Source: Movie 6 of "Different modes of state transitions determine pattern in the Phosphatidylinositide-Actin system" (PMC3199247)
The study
The authors depolymerise actin in Dictyostelium cells with latrunculin A, rinse the drug away, and film how the cortical actin system reorganises, in relation to PTEN, the phosphatase that converts PIP3 to PIP2 at the plasma membrane.

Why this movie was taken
It is one of two recordings of PTEN-null cells (AX2 background), made to look at actin behaviour without any action of PTEN. The cell was pre-treated with 5 µM latrunculin A and is recovering from it. It expresses LimEΔ-GFP, a label for filamentous actin (white on black, brighter where there is more of it). Imaging is by TIRF microscopy, so only structures close to the cell surface attached to the substrate are seen. Single panel, one frame per second; the printed number is time in seconds from the start of the movie, 0 to 998. The length of the scale bar in the movie is not stated.

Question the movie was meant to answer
How is polymerised actin organised at the attached surface of a cell lacking PTEN during recovery, and does this organisation change over time, and if so, where and how?

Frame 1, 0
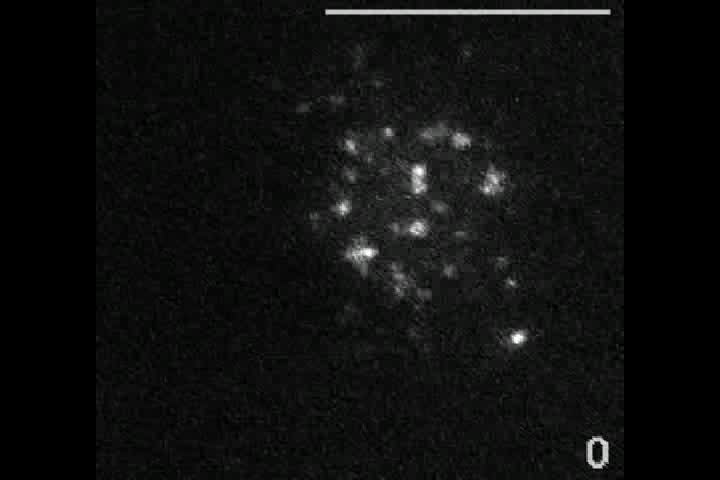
This is the substrate-attached cortex of a Dictyostelium cell, a thin actin network under the plasma membrane that normally turns over within seconds and drives protrusion, adhesion and endocytosis. Latrunculin A binds actin monomers and keeps them from polymerising, so filaments that disassemble are not replaced; once it is rinsed out, monomers become available again and nucleators such as the Arp2/3 complex can rebuild the network. In other work, recovering Dictyostelium cells first form small actin patches at arrested clathrin-coated pits, and later travelling waves at the border of PIP3-rich membrane [PMC2851664]. This cell has no PTEN, so it lacks a major route from PIP3 back to PIP2. The test is whether actin can still organise itself in space without that enzyme.

At the start, the cell has filamentous actin mainly in separate foci: LimEΔ-GFP marks some twenty patches of unequal brightness scattered over the attached area. Polymerisation is therefore local, with no continuous cortical sheet, leading edge or wave front at this surface. Some patches are compact; others are ragged or paired, probably several nucleation sites close together. Whether they are newly assembled or remnants that survived the drug, and whether they move or turn over, a single frame cannot say. A faint haze between the patches, probably unbound reporter in the cytosol, marks roughly where the cell is attached. The outlying bright focus lies beyond it and may mark a peripheral contact or a thin process.

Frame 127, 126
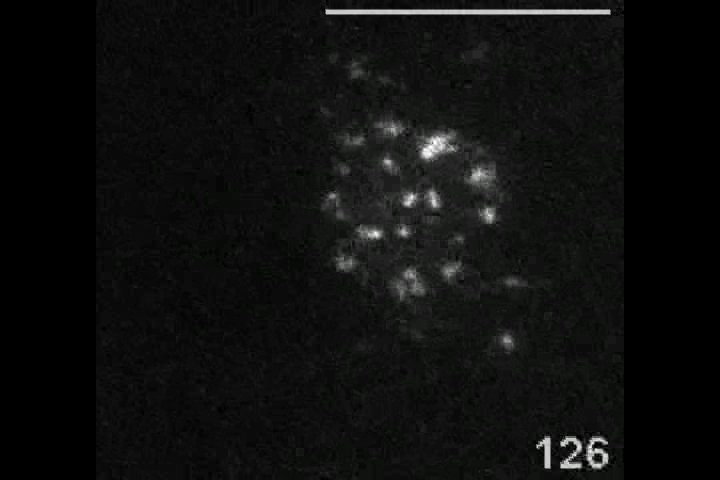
The cell keeps its actin in separate patches, and these are active structures, not inert remnants of the drug treatment. Over two minutes the number of patches and the area they occupy hardly change, while individual patches brighten, fade, change shape and shift by about their own width. Near the centre, a double patch becomes one compact focus, later an arc, and then two neighbouring foci. The cluster toward the upper edge gains LimEΔ-GFP and ends as the brightest, while the outlying focus stays near its place but dims.

Such remodelling suggests continuing assembly and disassembly within patches, probably by Arp2/3-driven branching, with monomer supply recovered enough to sustain it. Splitting and merging are not certain, because a patch could also vanish as another forms beside it. Brightening in one patch does not spread through its neighbours, so no wave has formed. The cell can therefore maintain localised, dynamic actin without PTEN, but shows no larger-scale order yet.

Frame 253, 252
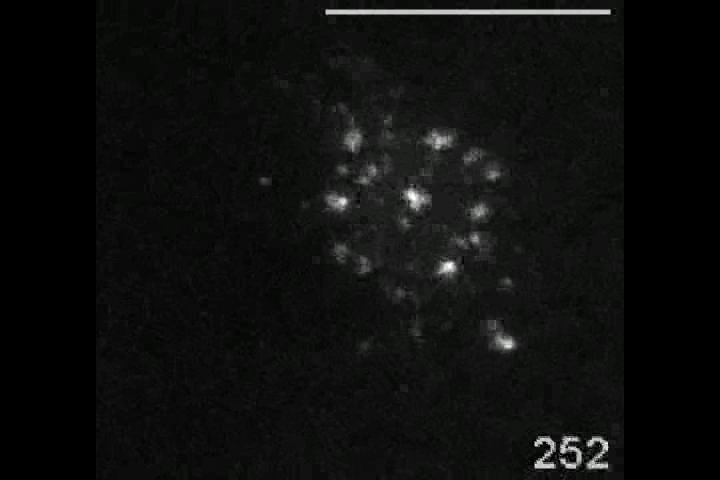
The cell still builds actin at separate sites, and each site runs on its own schedule. A patch in the upper-left interior gains LimEΔ-GFP until about 210 s, then stretches out and fades. The ragged cluster at the lower margin disperses early and is almost gone by 252 s, while the patch beside it brightens and stays strong. The central pair becomes linked by a short bar, then resolves into a single focus, which looks like fusion but could also be the loss of one partner.

This asynchrony argues for local control of the balance between nucleation and disassembly, rather than a cell-wide rise in available monomer. About two thirds of the sites stay occupied through nearly all of these two minutes, yet the signal at a typical site loses half its correlation in 7 to 8 s. The sites thus persist while their actin content fluctuates quickly, which fits repeated assembly at one spot. In other recovering cells, actin joins a clathrin-coated structure for only about ten seconds before it leaves the membrane [PMC2851664]; successive endocytic events could underlie these sites, but clathrin is not shown. The outlying focus has brightened again, so its earlier dimming was a fluctuation, not a decline. No wave has formed.

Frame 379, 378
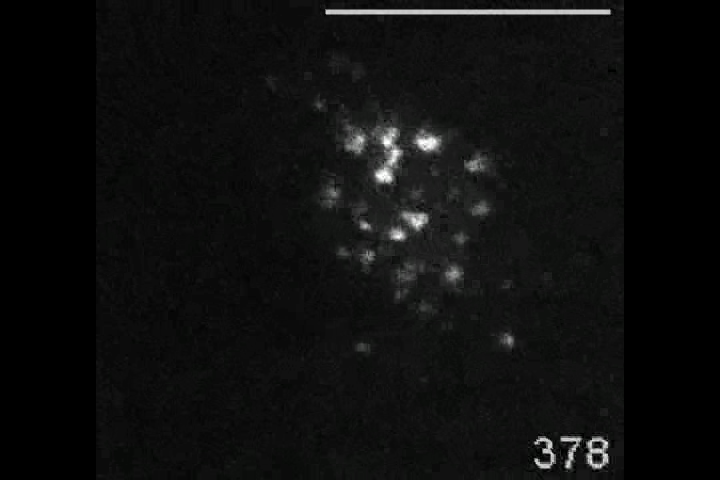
The cell is still renewing its actin patch by patch, but near its upper edge neighbouring sites have now become linked. A patch beneath the upper row gains LimEΔ-GFP abruptly at about 296 to 300 s, gives way to two small foci by 356 s, and at 378 s is part of a short chain reaching up to the row. Closely spaced nucleation sites probably now share or bridge their branched networks. A chain seen at one time point is not a wave, and nothing spreads from it yet.

Patch lifetimes differ widely. One patch near the lower margin appears by about 264 to 272 s and is gone by 294 s, whereas its neighbour persists throughout, weakening only at the end. The central actin moves toward the lower side in a step: the old site holds its place until it fades at about 310 s, while a new one lights up beside it from about 305 s and then persists. Assembly at a new site explains this better than sliding. The outlying focus dims, then partly recovers, as before.

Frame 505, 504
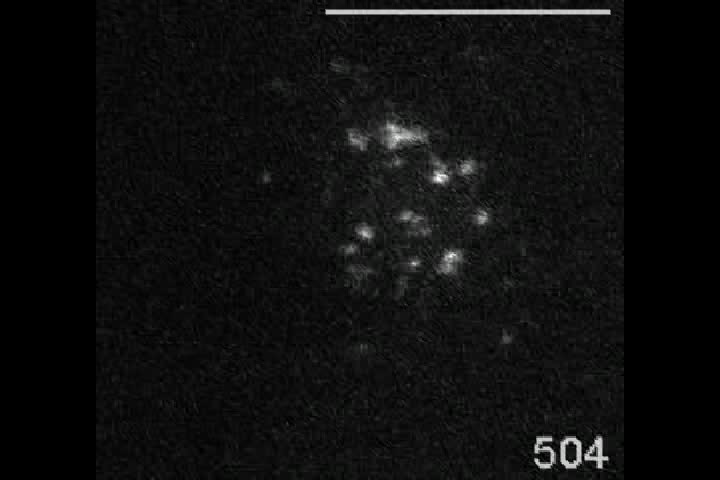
The cell is still assembling actin at separate sites, and the links between them do not last. The chain below the upper row has broken up by 420 s. Its lowest site then nearly loses LimEΔ-GFP at 440 s, is bright again at 462 s and fades by 484 s, which supports the earlier suggestion of repeated assembly at one spot. A new compact patch appears between the centre and the upper right edge at 440 s and persists to 504 s, while the patch on the left flank dwindles away. The central patch stays strong until about 490 s, then breaks into weak fragments.

By 484 to 504 s, two upper-row sites are joined by a broad band of actin, probably through neighbouring branched networks overlapping; it stays local and no wave has started. Polymerised actin at this surface declines late in the interval: the area the patches occupy falls steadily from about 470 s and is nearly a third smaller at 504 s than around 400 s. The haze of unbound reporter between patches weakens over the same time, so somewhat looser contact with the substrate may contribute as well as net disassembly.

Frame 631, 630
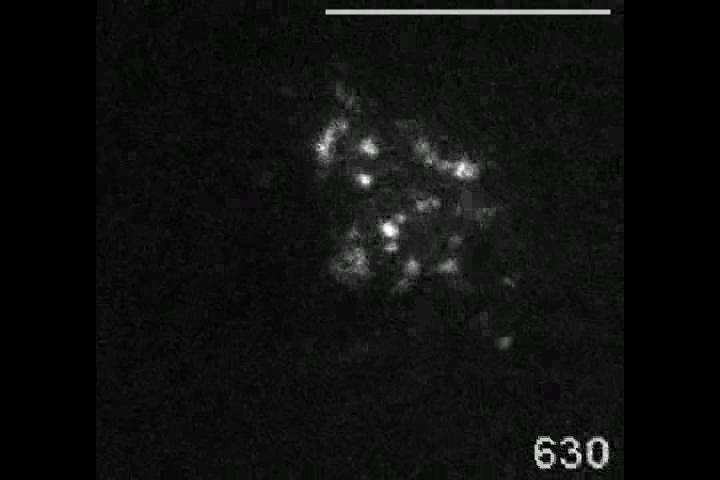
The cell changes pace late in this interval: actin that had been renewed site by site now expands at several sites together, and at one of them it travels. Until 588 s the patches mostly keep their places. The upper band weakens, and the sites on the lower left join into an arc from 568 s. By 608 s LimEΔ-GFP has brightened and spread along the upper edge, the right flank and the lower margin, so the dimness at 504 s was no lasting loss of filaments.

From 604 s the upper-left actin opens into a curved band whose outer edge moves steadily outward, by about a patch width up to 630 s, leaving weaker cortex with two compact foci behind it. Assembly on the outer side with loss behind explains this, so the cell has made a small, local wave front, which is now reaching the edge of the attached area. Meanwhile the right-flank patch has almost faded and a bright focus stands near the centre. Shared activation, perhaps through Ras and PIP3, is a guess; closer membrane contact could contribute to the brightening in TIRF, but not readily to the steady outward movement.

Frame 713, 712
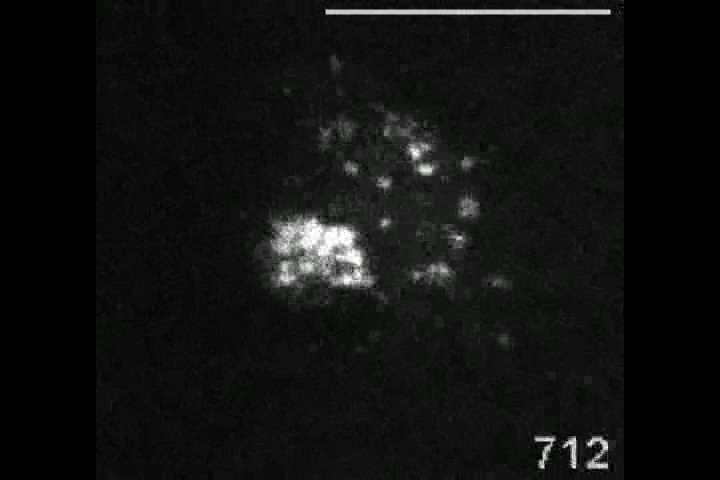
The cell breaks its patchwork organisation at one site: actin at the lower left grows into a dense, continuous zone while the rest of the attached cortex keeps separate patches. The diffuse patch there becomes ring-like by about 650 s, then a bright C-shaped band around an actin-poor interior at 672 s. The band thickens, and LimEΔ-GFP fills the interior by 712 s. The zone grows outward from the border of the attached area: by 712 s about three quarters of it covers ground where neither patches nor cytosolic haze were seen before. The cell is therefore probably pushing out and attaching new membrane as the actin grows.

A self-reinforcing loop, perhaps Ras and PIP3 driving Arp2/3 branching, could explain such local growth; without PTEN, PIP3 might persist longer, but no PIP3 marker is shown. Because the zone fills in without clearing behind, it is an expanding actin-rich domain rather than an established travelling wave.

The small upper-left front continues outward until about 636 s, reaches the edge of the attached area and collapses by 644 s, so not every local front grows. Patches elsewhere keep turning over, some weaker, possibly through competition for monomer.

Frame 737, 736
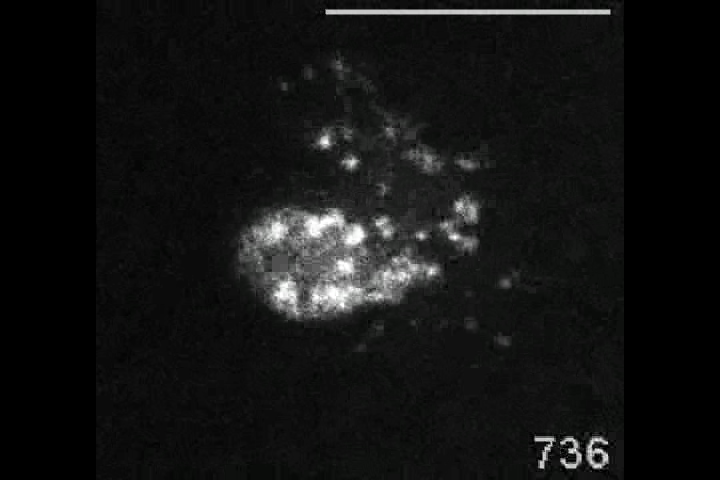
The cell's actin-rich domain is now spreading as a front, with the densest filaments moving to its border. Between 712 and 736 s the domain advances outward on its left and lower sides, while its upper border moves little. LimEΔ-GFP thins in the interior from about 724 s, leaving bright upper and lower borders with foci between them. The interior keeps more actin than the cortex outside, so clearing is only partial, but this weakens my earlier reading of a domain that fills in without loss behind.

From 728 s the lower border also extends toward the right flank and by 732 s reaches a patch there, probably through new assembly between the two. Local activation with delayed disassembly or inhibition could produce this pattern, and here it arises without PTEN. Membrane settling or lifting could contribute in TIRF. Patches elsewhere still turn over separately, such as the central one, bright at 724 s and nearly gone by 736 s.

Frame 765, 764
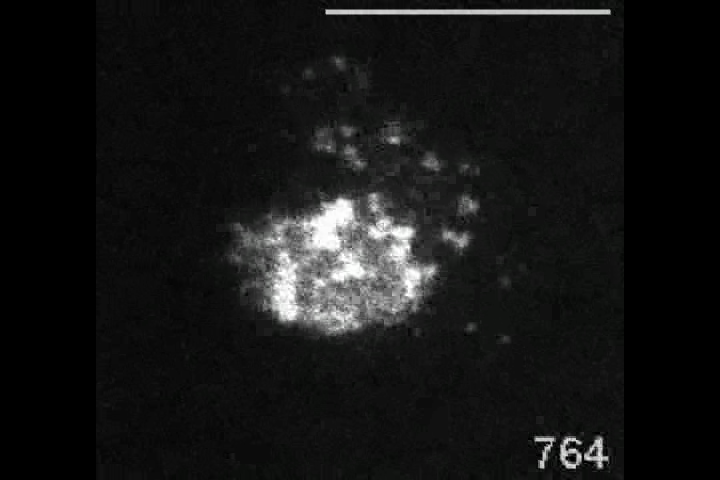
The cell is organising the actin-rich domain into a rim of dense filaments around an interior of intermediate density. At 736 s the domain was open toward the right flank between its two borders. This gap fills from 744 s, and by 760 to 764 s a bright border closes most of that side, probably incorporating patches already there. The lower and lower-right border advances most, about a patch width, while the upper border thickens into one large mass by 756 s and moves little.

The left side reverses: its outer zone advances until about 756 s, then becomes ragged, loses LimEΔ-GFP and draws back as a dense band forms further in. Outward spread has therefore failed there, by filament loss or by membrane lifting off the substrate.

The interior keeps diffuse actin and central foci, so the front separates two cortical states rather than leaving bare cortex behind. In other work on PTEN-expressing cells, such waves enclose PIP3-rich membrane [PMC2851664]; a similar state here is a guess, but the pattern shows that PTEN is not needed for the actin rim itself. Patches beyond it remain separate.

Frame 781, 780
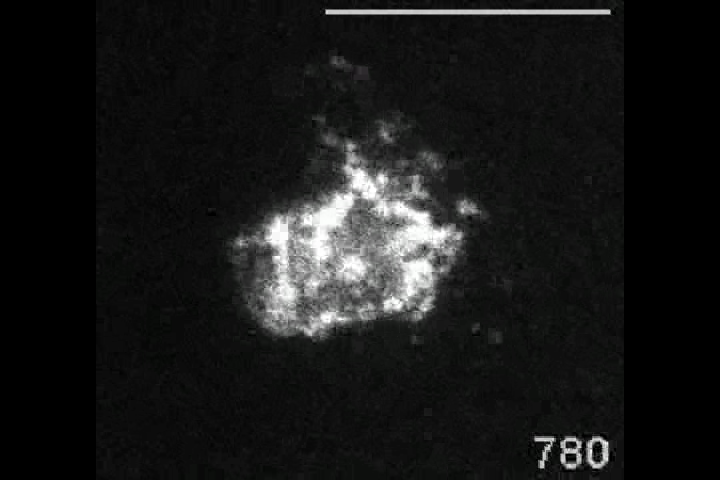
The actin-rich domain is now expanding toward the upper edge and right flank, and the cell advances it partly by building actin at sites just ahead of the rim. Small foci bridge the gap to the upper patches by 772 s, brighten by 776 s and join the rim as a pointed extension at 780 s. On the right, the border reaches the formerly separate flank patch. Local seeding followed by branching between the seeds, probably by Arp2/3, fits this uneven advance better than a smooth front.

Behind it, the upper mass separates into an outer band and an inner focus, which then weakens, while the upper interior settles to intermediate LimEΔ-GFP. This supports two cortical states, with dense actin favoured at their boundary.

The lower margin sharpens into a thin rim and withdraws slightly near its middle, so expansion is directional. On the left, the inner band thins and the outer zone regains some actin, so the stall there was not a lasting loss; membrane settling may contribute.

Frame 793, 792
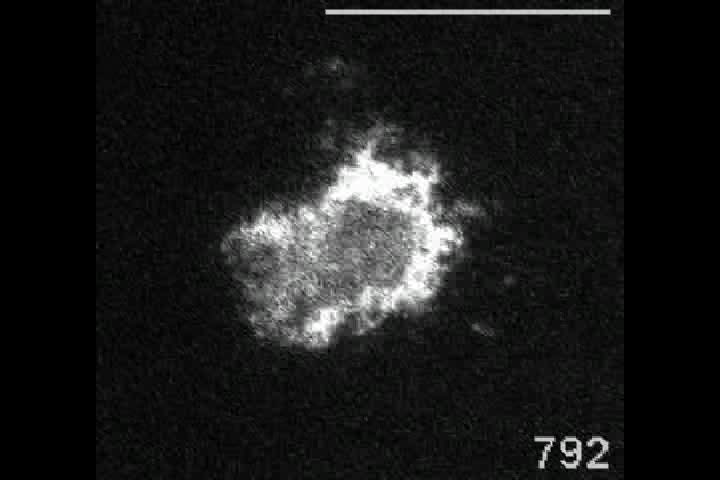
The cell is resolving its actin-rich domain into two clearer cortical states: a dense rim, and an interior with a fairly even, intermediate filament density. The central focus fades by about 786 s and the inner left band dissolves by 790 to 792 s, so LimEΔ-GFP now shows a smooth interior still well above the cortex outside. Filaments are probably being disassembled faster than Arp2/3 can replace them behind the front, while a sparser network persists there.

At the upper and upper-right border, the separate seeds and the pointed extension fill in within about 6 to 8 s to form one thick band, which reaches further out and takes in nearby patches. The right-flank actin joins into a continuous rim as its inner edge clears outward. This growth outside with loss inside is now good evidence for a propagating wave, formed without PTEN.

The front is polarised: the left side stays diffuse, and the lower right margin withdraws slightly. Weak patches outside remain separate.

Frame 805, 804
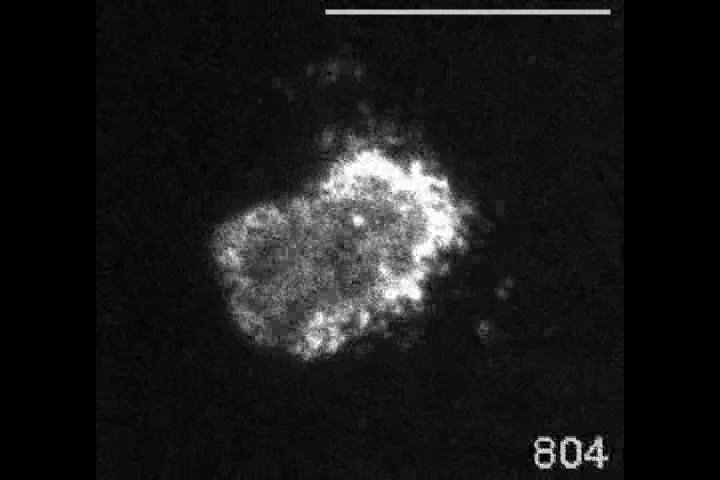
The cell now carries its border outward mainly on the left and lower sides, while toward the upper right it removes dense actin behind a front that is almost standing still. From about 796 s the thick upper band loses LimEΔ-GFP on its inner side, becoming a narrower arc by 804 s. Its outer edge hardly advances and the pointed extension fades; only where the arc meets the right flank do dense filaments still move outward. Rear disassembly therefore continues even where the front pauses, so the two edges are not rigidly coupled.

The interior evens out across the domain as the bright zone on the upper left dissolves. The left border, diffuse at 792 s, advances by about half a patch width and gains a thin rim of small foci, so front-like assembly is resuming there; the lower left advances as far without a dense rim. Front density and advance are thus poorly matched, and new membrane contact may contribute. The lower rim breaks into separate masses, showing that the front is locally unstable.

A compact focus appears inside by 800 s and persists to 804 s. The interior can thus still nucleate actin locally; an endocytic site is possible, but no marker tests this.

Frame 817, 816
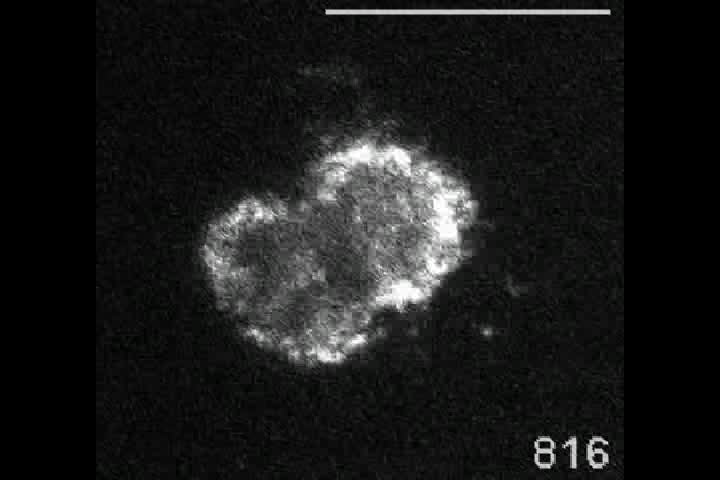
The cell now drives the wave outward in opposite directions, so the actin-rich domain becomes two-lobed. The left border, diffuse until recently, advances and gains a distinct LimEΔ-GFP rim, most clearly on its upper part from 808 to 810 s, so front assembly has resumed there. The right-flank rim also moves outward slightly, while the upper band narrows further into an arc with little outward movement.

Between the lobes, the rim is weak at the upper border and the edge becomes notched from about 810 s as the arc's end curves inward. Front assembly has probably failed locally there, although membrane lifting could also cause it; the interiors remain connected, so the domain has not split. The lower masses reorganise into a thin crescent by 816 s, so their fragmentation was temporary.

The interior focus fades by 812 s. Its lifetime of roughly ten seconds fits an endocytic actin burst, without proving one. Actin outside remains sparse, with the patches beyond the upper border fading.

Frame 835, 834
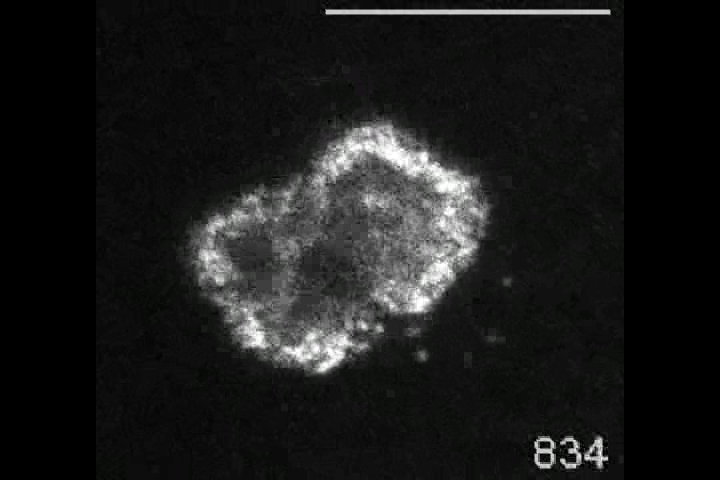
The cell is advancing the wave on most sides and closing its two-lobed border into a more continuous rim. The upper arc, which had stalled, pushes outward as a blunt point, most clearly from 824 s, while the left border also advances and thickens. The weak stretch in the upper notch regains LimEΔ-GFP from about 828 s and moves outward, so the front failure there was temporary; renewed assembly spreading from the flanking rims is likely, though membrane resettling could contribute. The lower notch remains, with only small foci along it.

Behind the front, actin thins unevenly: low-density areas deepen in the left lobe and centre, separated by a strip of denser network. The interior is therefore less uniform than it seemed earlier, probably because net disassembly varies locally. The right-flank rim loses its densest masses and becomes more diffuse while still edging outward, so advance does not require peak filament density. Outside, the upper patches almost disappear, but small foci still form near the lower right.

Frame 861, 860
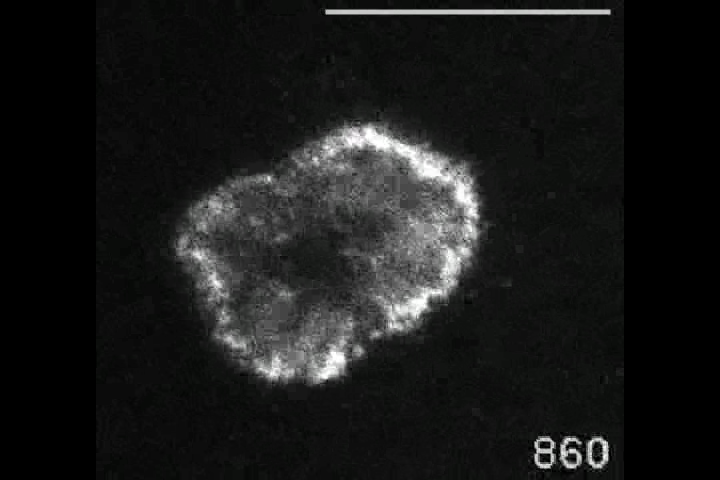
The cell is turning the two-lobed wave into a nearly closed, narrower rim around a progressively depleted centre. The lower notch narrows as actin bridges it by about 848 s, leaving only a shallow, weakly labelled indentation at 860 s, and the upper notch becomes shallower too. Assembly from the flanking fronts probably meets there, although membrane settling could help.

Expansion is slower than before and uneven: the left tip, upper-left and lower border still advance, while the top pauses and the right flank withdraws slightly. The domain already covers nearly twice the area that the cell occupied with its patches, so the front is not simply filling an existing contact area; the cell spreads as the wave grows.

Inside, the denser strip between the two depleted areas dissolves by about 848 s, and a single LimEΔ-GFP-poor centre deepens by 860 s. Diffuse actin remains toward the right and lower rim, as expected if disassembly continues with time behind the front, so the interior is not one uniform state. The foci outside fade almost completely, perhaps through monomer competition or loss of contact.

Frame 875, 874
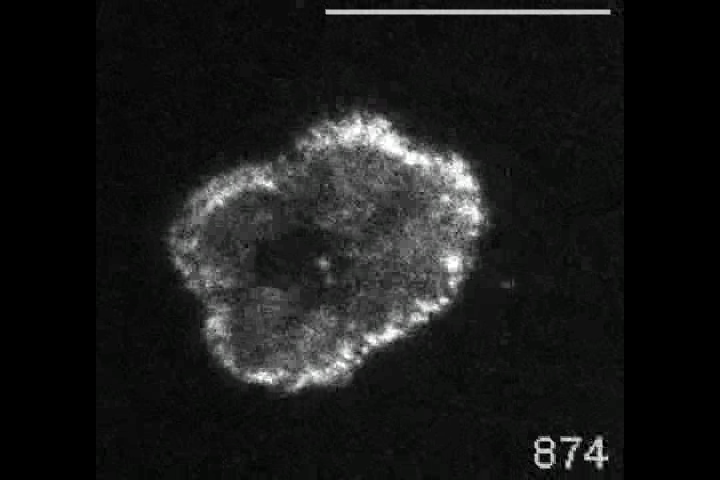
The cell completes the lower part of the wave rim and renews its advance at the top. Actin fills the last lower indentation by about 872 s, and the thick masses on either side thin into one narrow, beaded rim. Assembly there probably continues at closely spaced sites while older filaments are lost behind it.

The top pushes out as a broad bulge from about 868 s, and the upper-left border gains LimEΔ-GFP and moves outward as a clear band, so the pause at the top was temporary. The upper notch between them stays weakly labelled and deepens again because its neighbours advance faster, so neighbouring stretches of front still progress independently.

Diffuse actin thins toward the right and lower rim, consistent with continued net disassembly. Yet a compact focus appears faintly beside the depleted centre at 868 s and is bright by 872 s, so this cortex can still nucleate actin, perhaps at an endocytic site.

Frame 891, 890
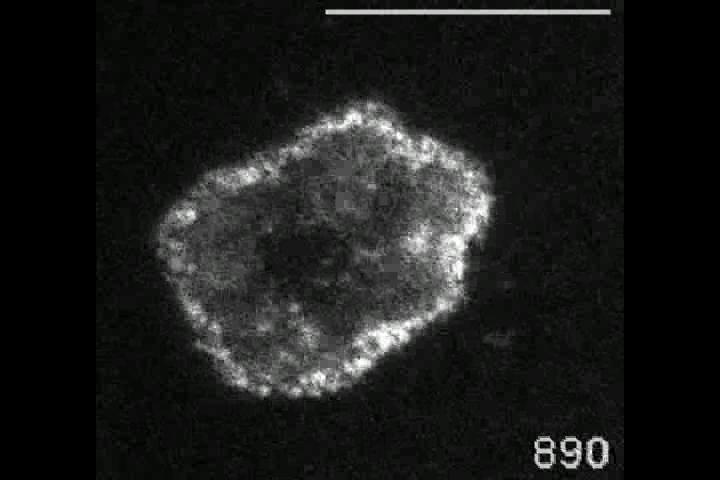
The cell closes the wave into an almost continuous, beaded actin rim, with its lagging stretches catching up. The upper notch, which was deepening earlier, gains LimEΔ-GFP and moves outward until it is nearly straight by 888 to 890 s, and the indentation on the lower left flattens as well. Assembly probably spreads into these gaps from the flanking fronts, although membrane settling could contribute. The left border still advances, and the top narrows from a thick band to a thinner rim as actin is lost behind it.

The right flank becomes irregular: its upper part edges outward, while an indentation forms below it from about 880 s. Actin gathers just inside this indentation by 888 s, so local reassembly can occur behind a stalled front; slight membrane retraction is another possibility. New small patches also appear in the lower interior, so the cortex there remains able to polymerise actin. The focus beside the depleted centre fades by about 880 s, again after roughly ten seconds.

